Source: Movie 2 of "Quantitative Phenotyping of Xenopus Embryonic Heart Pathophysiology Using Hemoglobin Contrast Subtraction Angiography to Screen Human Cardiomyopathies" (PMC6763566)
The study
The authors image the beating hearts of living Xenopus tropicalis tadpoles with hemoglobin contrast subtraction angiography (HCSA), which uses hemoglobin's wavelength-dependent light absorption as built-in contrast for blood, with no injected dye. They use it to measure heart function after myh6 knockdown or ethanol exposure.

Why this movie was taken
It demonstrates HCSA with a high-speed colour camera, separately from the still-image series used for the measurements. Left panel: original colour movie. Right panel: processed grayscale HCSA movie of the same view, in which hemoglobin-rich areas presumably appear bright (the paper does not state the grey scale). Labels at the start give 250 fps for both. In the study's functional imaging, stage 44-45 tadpoles are held in agarose with the ventral side exposed; stage, treatment and orientation are not stated for this movie. No clock or scale bar; playback speed is unknown, and many file frames are duplicates.

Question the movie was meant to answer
What can be seen of the heart, the peripheral vessels and the blood in them over time, in the colour and HCSA views?

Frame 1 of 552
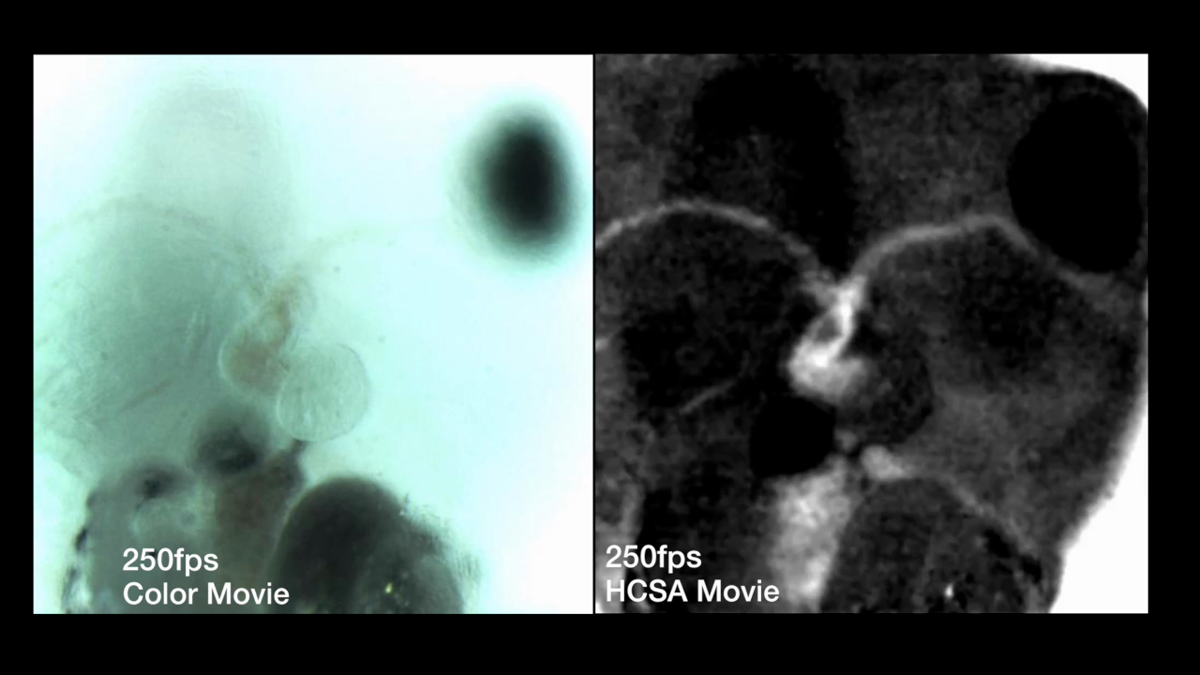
This is the three-chambered heart of a living Xenopus tadpole. Two atria receive venous blood and fill a single muscular ventricle, which ejects through the outflow tract into paired arterial arches supplying the head and body. Red cells serve as the tracer: hemoglobin absorbs some wavelengths far more strongly than others, so HCSA can separate blood from tissue without dye. The movie tests whether this reveals chamber filling, ejection and flow in the peripheral vessels.

Blood is now concentrated at the arterial end of the heart. Hemoglobin signal fills a curved channel, probably the outflow tract, which continues into two thin arteries arching to either side of the head. The rounded, translucent chamber beside it, probably the ventricle, shows fine wall striations but little hemoglobin, as expected near the end of systole. A single frame cannot confirm this phase, and an atrium lying behind could contribute to the signal. Behind the heart, the strong signal in reddish tissue fits a blood-rich liver, and the small bright spots in front of it are probably veins returning to the heart. The pigmented eye stays dark, so HCSA is not simply reporting absorption. The bright margin outside the body is background, not blood.

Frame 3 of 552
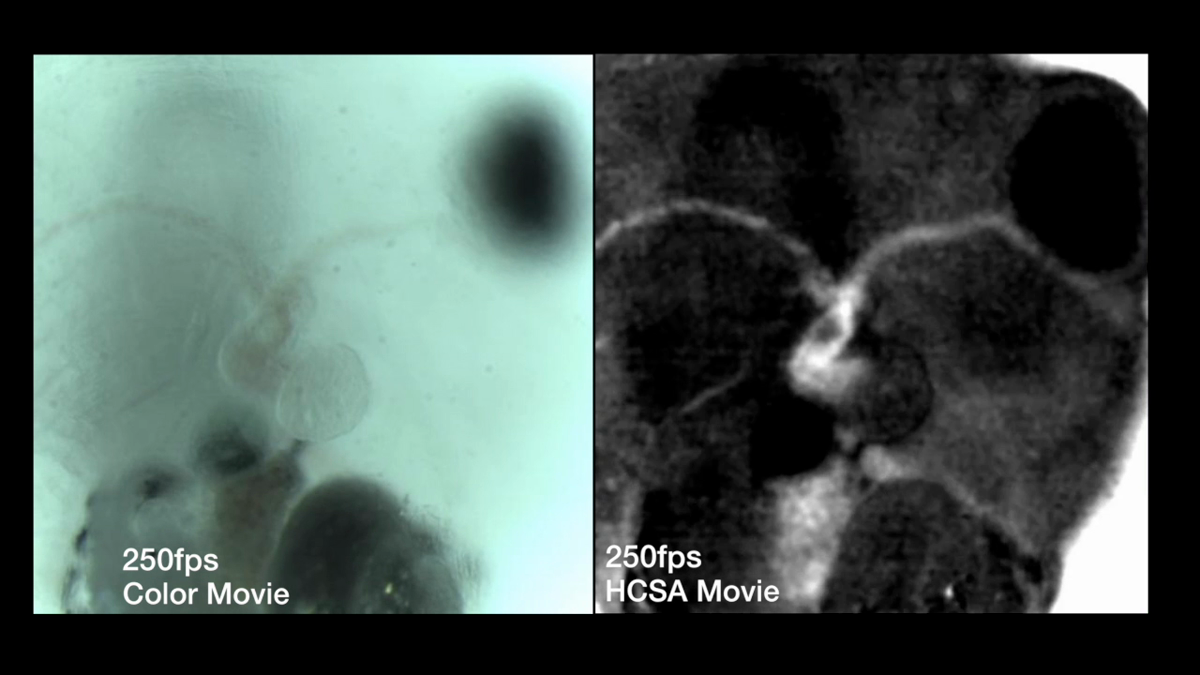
The heart barely moves over this interval, and blood stays where it was: hemoglobin still fills the probable outflow tract and both arterial arches, while the round chamber keeps its size and outline and stays nearly empty of signal. If these are consecutive camera frames, only a few milliseconds have passed. A tadpole heartbeat usually lasts hundreds of milliseconds, so a still heart is expected and neither confirms nor rules out the end-systolic reading.

The tissue looks darker in the colour view only because the very first frame is overexposed, background included; the next two frames match each other, so this is an exposure or display effect and not a change in the animal. The hemoglobin pattern in HCSA holds nearly constant through it, as expected if the method depends on the difference in absorption between wavelengths, although one bright frame is weak evidence. With less glare, the arches are easier to see in colour and follow the same paths as the HCSA signal, supporting their identification as blood-filled vessels.

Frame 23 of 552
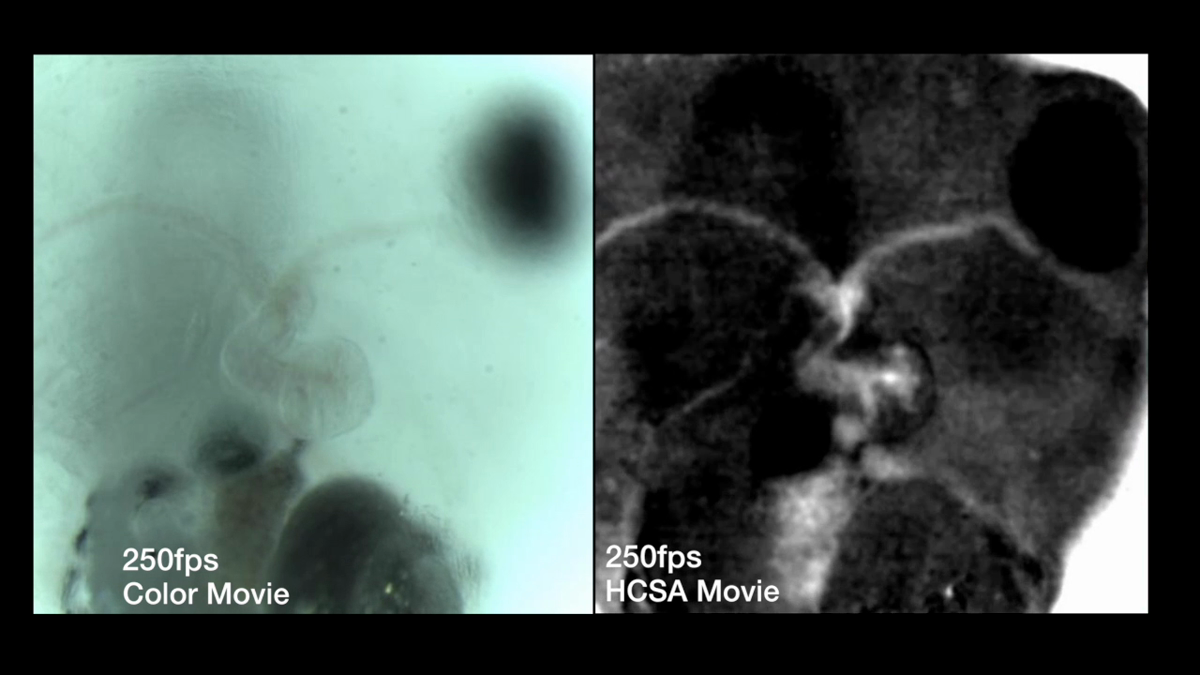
The ventricle is now filling. Blood stays pooled beside it for most of the interval, then advances quickly as a tongue into the round chamber and spreads into branches, while the neighbouring pool fades. This transfer points to diastole, with blood probably crossing the atrioventricular opening, perhaps pushed by atrial contraction.

The branched signal fits blood entering the spaces between trabeculae, the muscular ridges that probably cause the striations. The chamber's outer outline changes little so far, and a dark rim, probably compact wall, still surrounds the blood.

I earlier assigned the whole bright curve to the outflow tract; its lower part is more likely blood in an atrium, though overlap in this projection leaves backflow from the outflow tract possible. The upper channel and both arches stay filled, so the arteries hold blood while the ventricle refills. Closed outflow valves could explain this, but the valves themselves are not resolved.

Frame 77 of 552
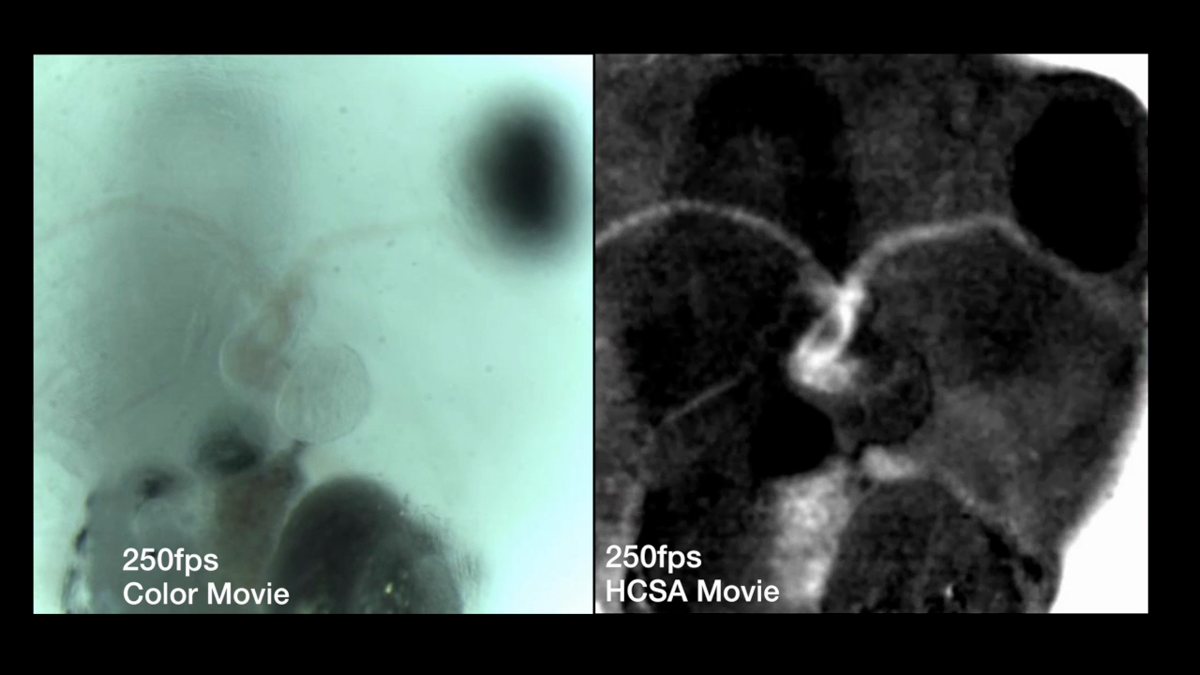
The ventricle finishes filling, then ejects its blood into the outflow tract, completing a cardiac cycle from the nearly empty state seen at the start. Hemoglobin first packs the spaces between the trabeculae while the curved channel clears, and the chamber then stays full for roughly 20 movie frames. Next, the channel fills in continuity with both the ventricle and the arterial junction as the ventricular signal drains away, which fits systole.

The upper channel is therefore outflow tract. A fainter band of blood, divided from the outflow stream by a dark line, meanwhile spreads toward the lower curve from a small spot between liver and ventricle. The lower curve also brightens after the outflow tract, so it probably includes an atrium refilling behind it while the ventricle ejects.

The ventricle's headward free wall draws in by only about a tenth of the chamber's length as it empties, so contracting trabeculae are probably squeezing blood from the spaces between them. In the outflow tract, blood divides around a dark core, probably the spiral valve, which splits the stream in the Xenopus outflow tract during systole (PMC5307353). Both arches keep their signal throughout.

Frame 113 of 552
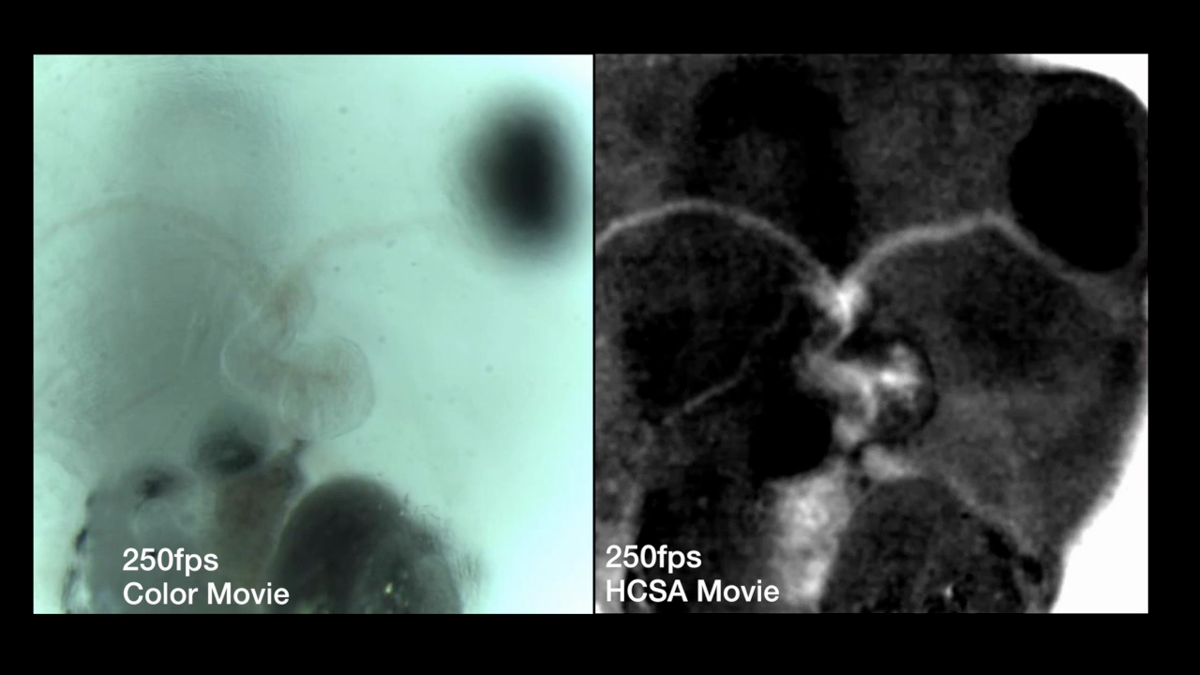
The ventricle stays nearly empty through most of this interval, then begins a second filling, repeating the slow hold and rapid inflow of the first beat. While it is empty, the curved pool beside it keeps its hemoglobin signal, and a small spot between the liver and the ventricle brightens. That spot is probably venous blood gathering in the sinus venosus or an atrium. Blood then quickly enters the ventricle and branches between the trabeculae as the lower pool drains and the ventricle's outline broadens slightly. A further strand links the venous spot to the ventricular blood, though overlapping chambers could produce that continuity.

The pool draining as the ventricle fills supports a filled atrium there, overlying the outflow tract in this projection. Outflow contraction or backflow could still contribute. The arterial junction and both arches remain filled, consistent with closed outflow valves, but persistent signal shows only that blood is present, not that it is flowing.

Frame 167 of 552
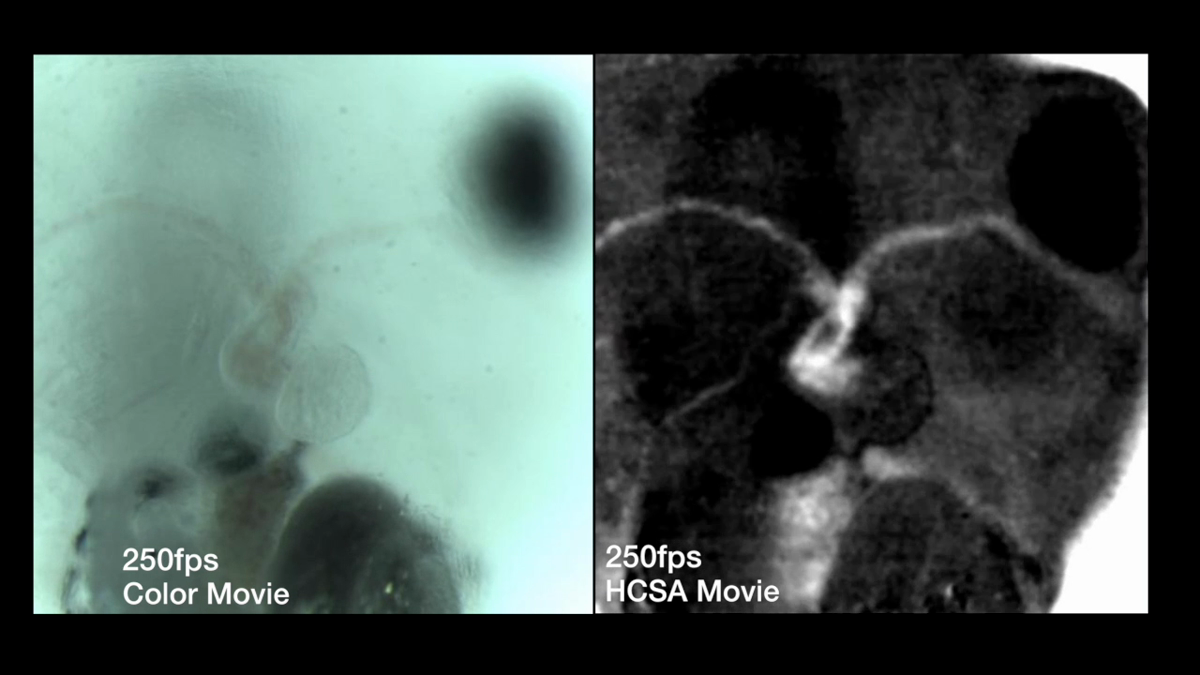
The ventricle completes its second beat in the same order as the first. Blood packs the spaces between the trabeculae as the curved channel clears, and the chamber then stays full through a pause, probably late diastole. The ventricle next ejects quickly: the channel refills in continuity with both the chamber and the arterial junction, and the ventricle ends almost free of hemoglobin within a little-changed outline.

Blood again borders a dark core in the outflow tract, so this is a repeatable feature, consistent with the spiral fold or cushion tissue. The channel's outer outline persists in colour even when bloodless, so thick walls or cushions may close its lumen between ejections.

The lower pool fills last, several frames after the outflow tract, and the venous spot between liver and ventricle fades as it does so. A faint band joins the two outside the ventricular outline. This order fits an upstream chamber, probably the sinus venosus, passing its blood into an atrium during ventricular systole, although residual blood in the proximal outflow tract could add to the pool. The strand beside the venous spot drains with the ventricle and is ventricular blood. Both arches remain blood-filled.

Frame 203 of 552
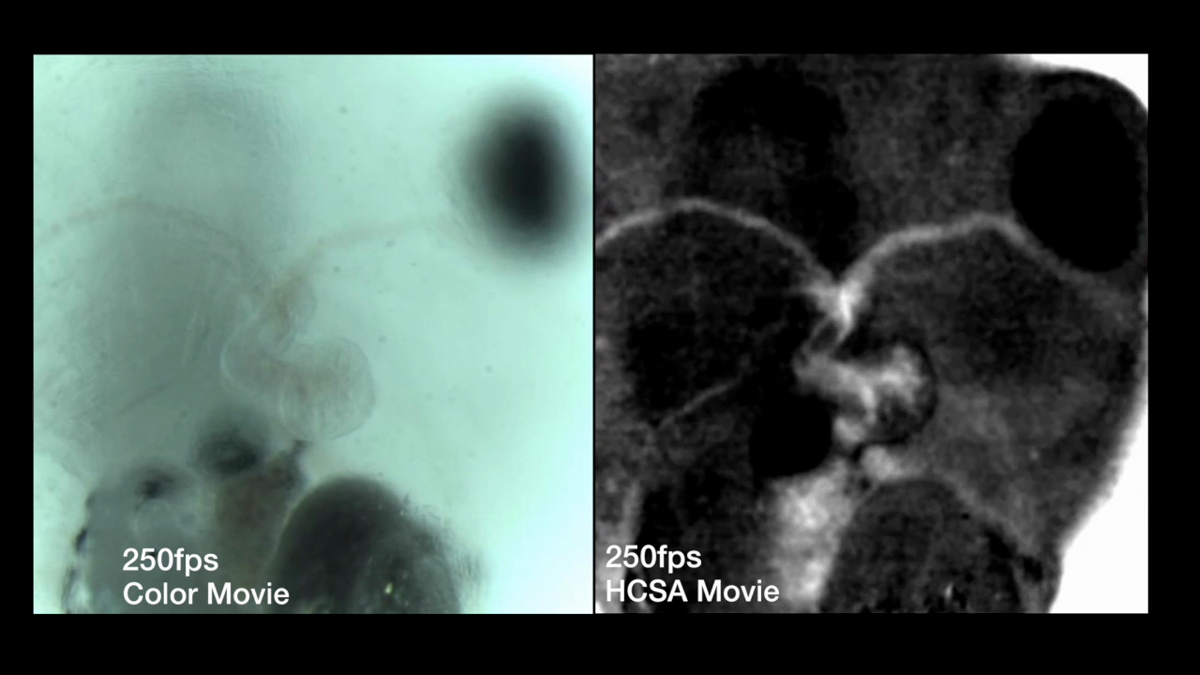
The ventricle begins a third filling, about as many movie frames after the second as the second was after the first. This regular spacing suggests a steady pacemaker rhythm, although the unknown playback speed prevents a heart rate. The ventricle first stays empty while the curved channel holds its blood. Meanwhile, the spot between liver and ventricle reappears and strengthens, consistent with venous return collecting in the sinus venosus or an atrium. Blood then surges into the ventricle and branches between the trabeculae as the lower pool drains.

Ventricular filling therefore combines slow collection upstream with rapid transfer, probably driven by atrial contraction and ventricular relaxation. The lower pool again empties as the ventricle fills, which supports an atrial contribution there, but overlap leaves backflow possible. The upper outflow blood narrows just before and during filling, while the arterial junction and arches keep their signal. This fits the outflow tract contracting after the ventricle and pushing its residual blood onward, though flow direction is not resolved.

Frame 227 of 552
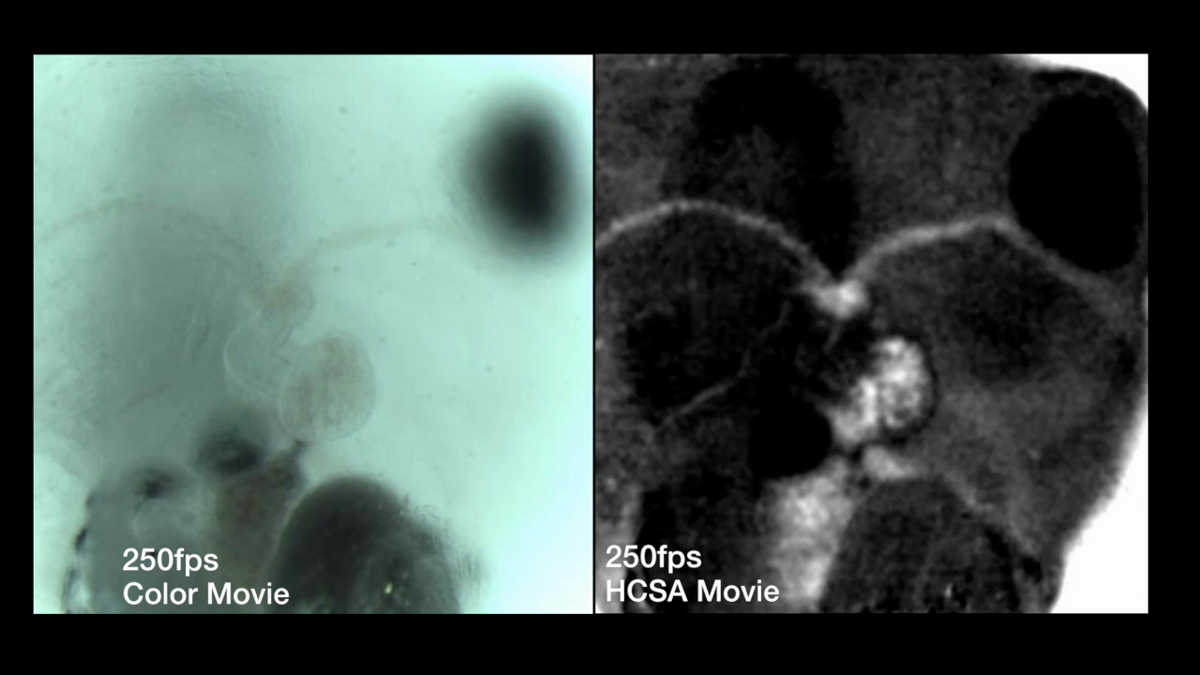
The ventricle completes its third filling and then waits, relaxed and loaded. Most of the transfer is quick: the tongue of blood from the neighbouring pool withdraws into the chamber within the first third of the interval, leaving the curved channel nearly clear of hemoglobin. Filling then slows to a trickle. Blood spreads into the last dark patches on the side of the ventricle nearest the liver, and the signal becomes a mesh, as expected if it occupies the spaces between trabeculae while the muscle itself stays dark. This open network probably lets the thin-walled heart hold blood close to its muscle, which in amphibians has little or no coronary supply.

Outflow blood shrinks to a compact spot at the arterial junction, separated from the full ventricle by the cleared channel, so no ejection has begun. The venous spot beside the liver stays bright although the ventricle is full, so it is more likely a vein or the sinus venosus than an atrium that empties with each beat.

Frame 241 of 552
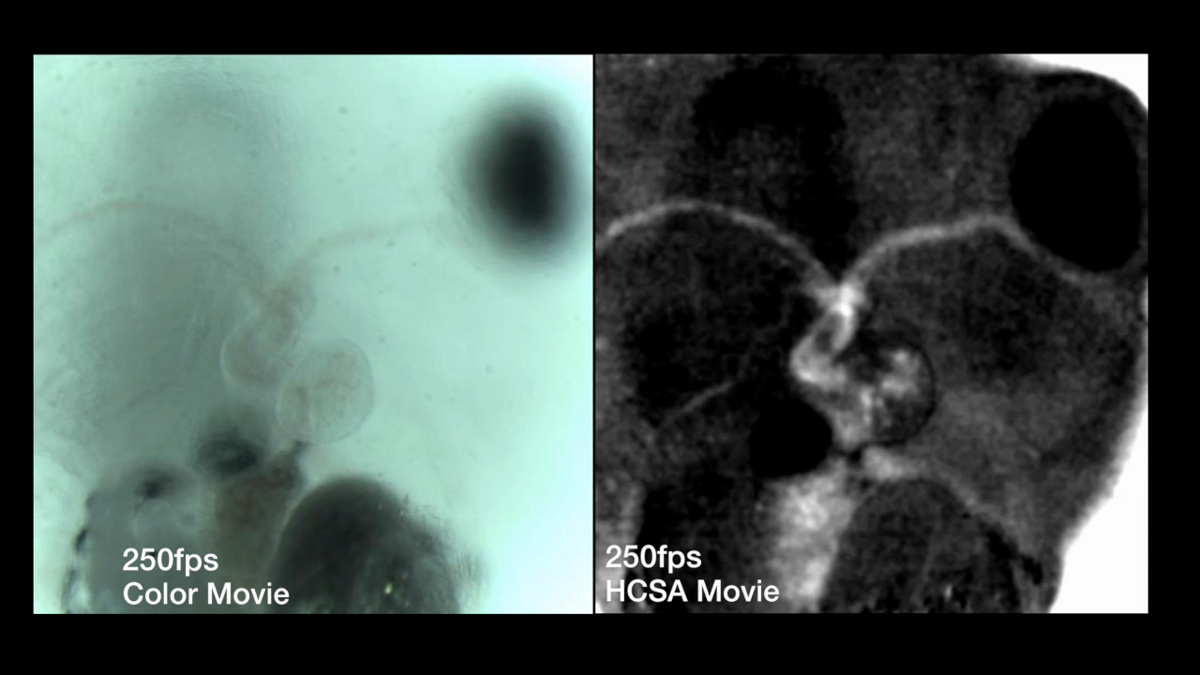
The ventricle begins its third ejection, and this interval catches the opening phase of systole. After a brief hold at full load, blood enters the cleared outflow tract as thin streams that skirt its bend and reach the arterial junction. The streams then thicken while ventricular signal drains. The dark core is outlined as soon as blood enters, which supports a solid fold around which the lumen opens under pressure, although two overlapping blood paths could look similar.

The ventricle empties from its free wall inward. Spaces along the headward and liver-side walls lose half their blood at about the same time, while the central spaces and the strand nearest the base lag by a few frames. The liver side looks dark first mainly because it held less blood. Blood squeezed from the periphery probably passes through the central spaces on its way out, which would delay their clearing.

A fainter band also spreads toward the lower pool from the blood at the ventricular base, outside the outlines of the ventricle and outflow tract, and it begins slightly before ejection. This is probably an atrium starting to refill behind them. Substantial blood remains in the ventricle, so ejection is incomplete. The vein beside the liver and both arches remain blood-filled, without a resolved pulse.

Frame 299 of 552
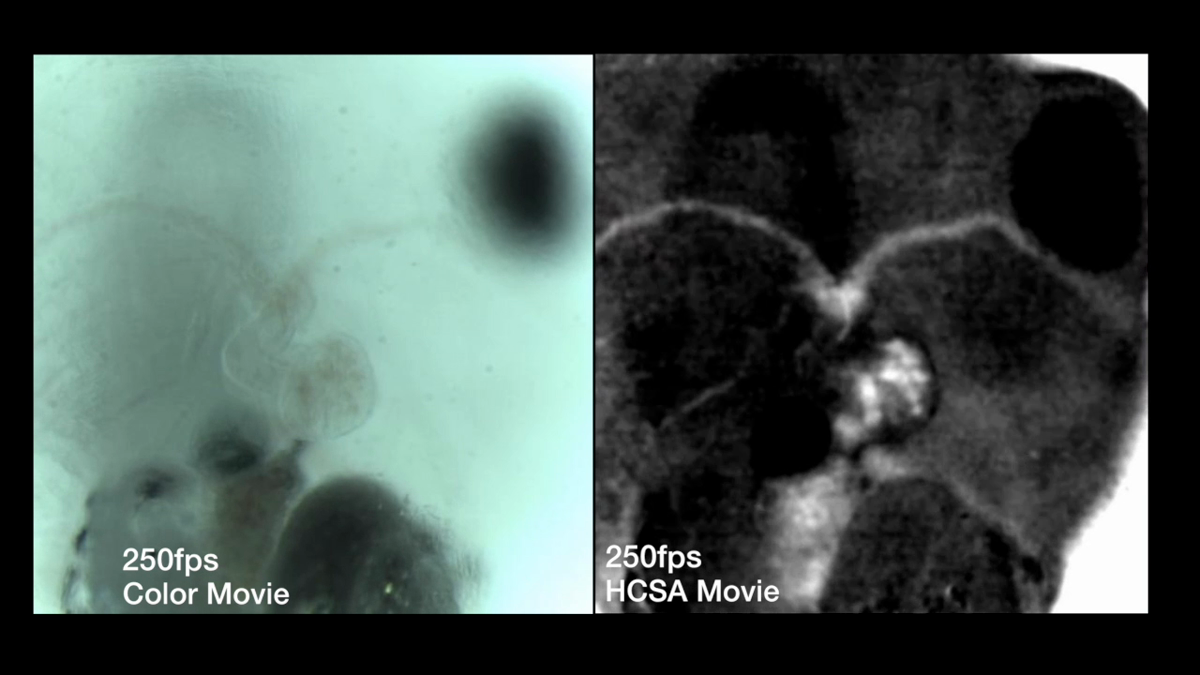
The ventricle finishes its third ejection, rests almost empty, then refills for a fourth beat, at about the same spacing as before. Its last blood leaves along central strands beside the outflow tract, and the hold that follows is much longer than the rapid refill.

The sequence of emptying helps separate outflow tract from atrium. The outflow blood narrows around its dark core and withdraws toward the arterial junction, probably as the outflow wall contracts, while the lower pool stays broad and sends its tongue into the ventricle. Blood leaving in opposite directions fits an atrium overlapping the proximal outflow tract, although some backflow remains possible.

I earlier merged two venous spots: the one beside the liver stays bright and is probably a vein, whereas a separate one at the ventricular base fades during ejection as the lower pool fills, then returns while the ventricle is still dark. It is therefore probably the sinus venosus, or another venous chamber, emptying into the atrium and refilling from the veins. It stays bright as the ventricle fills, as expected if the path into the contracting atrium is then closed.

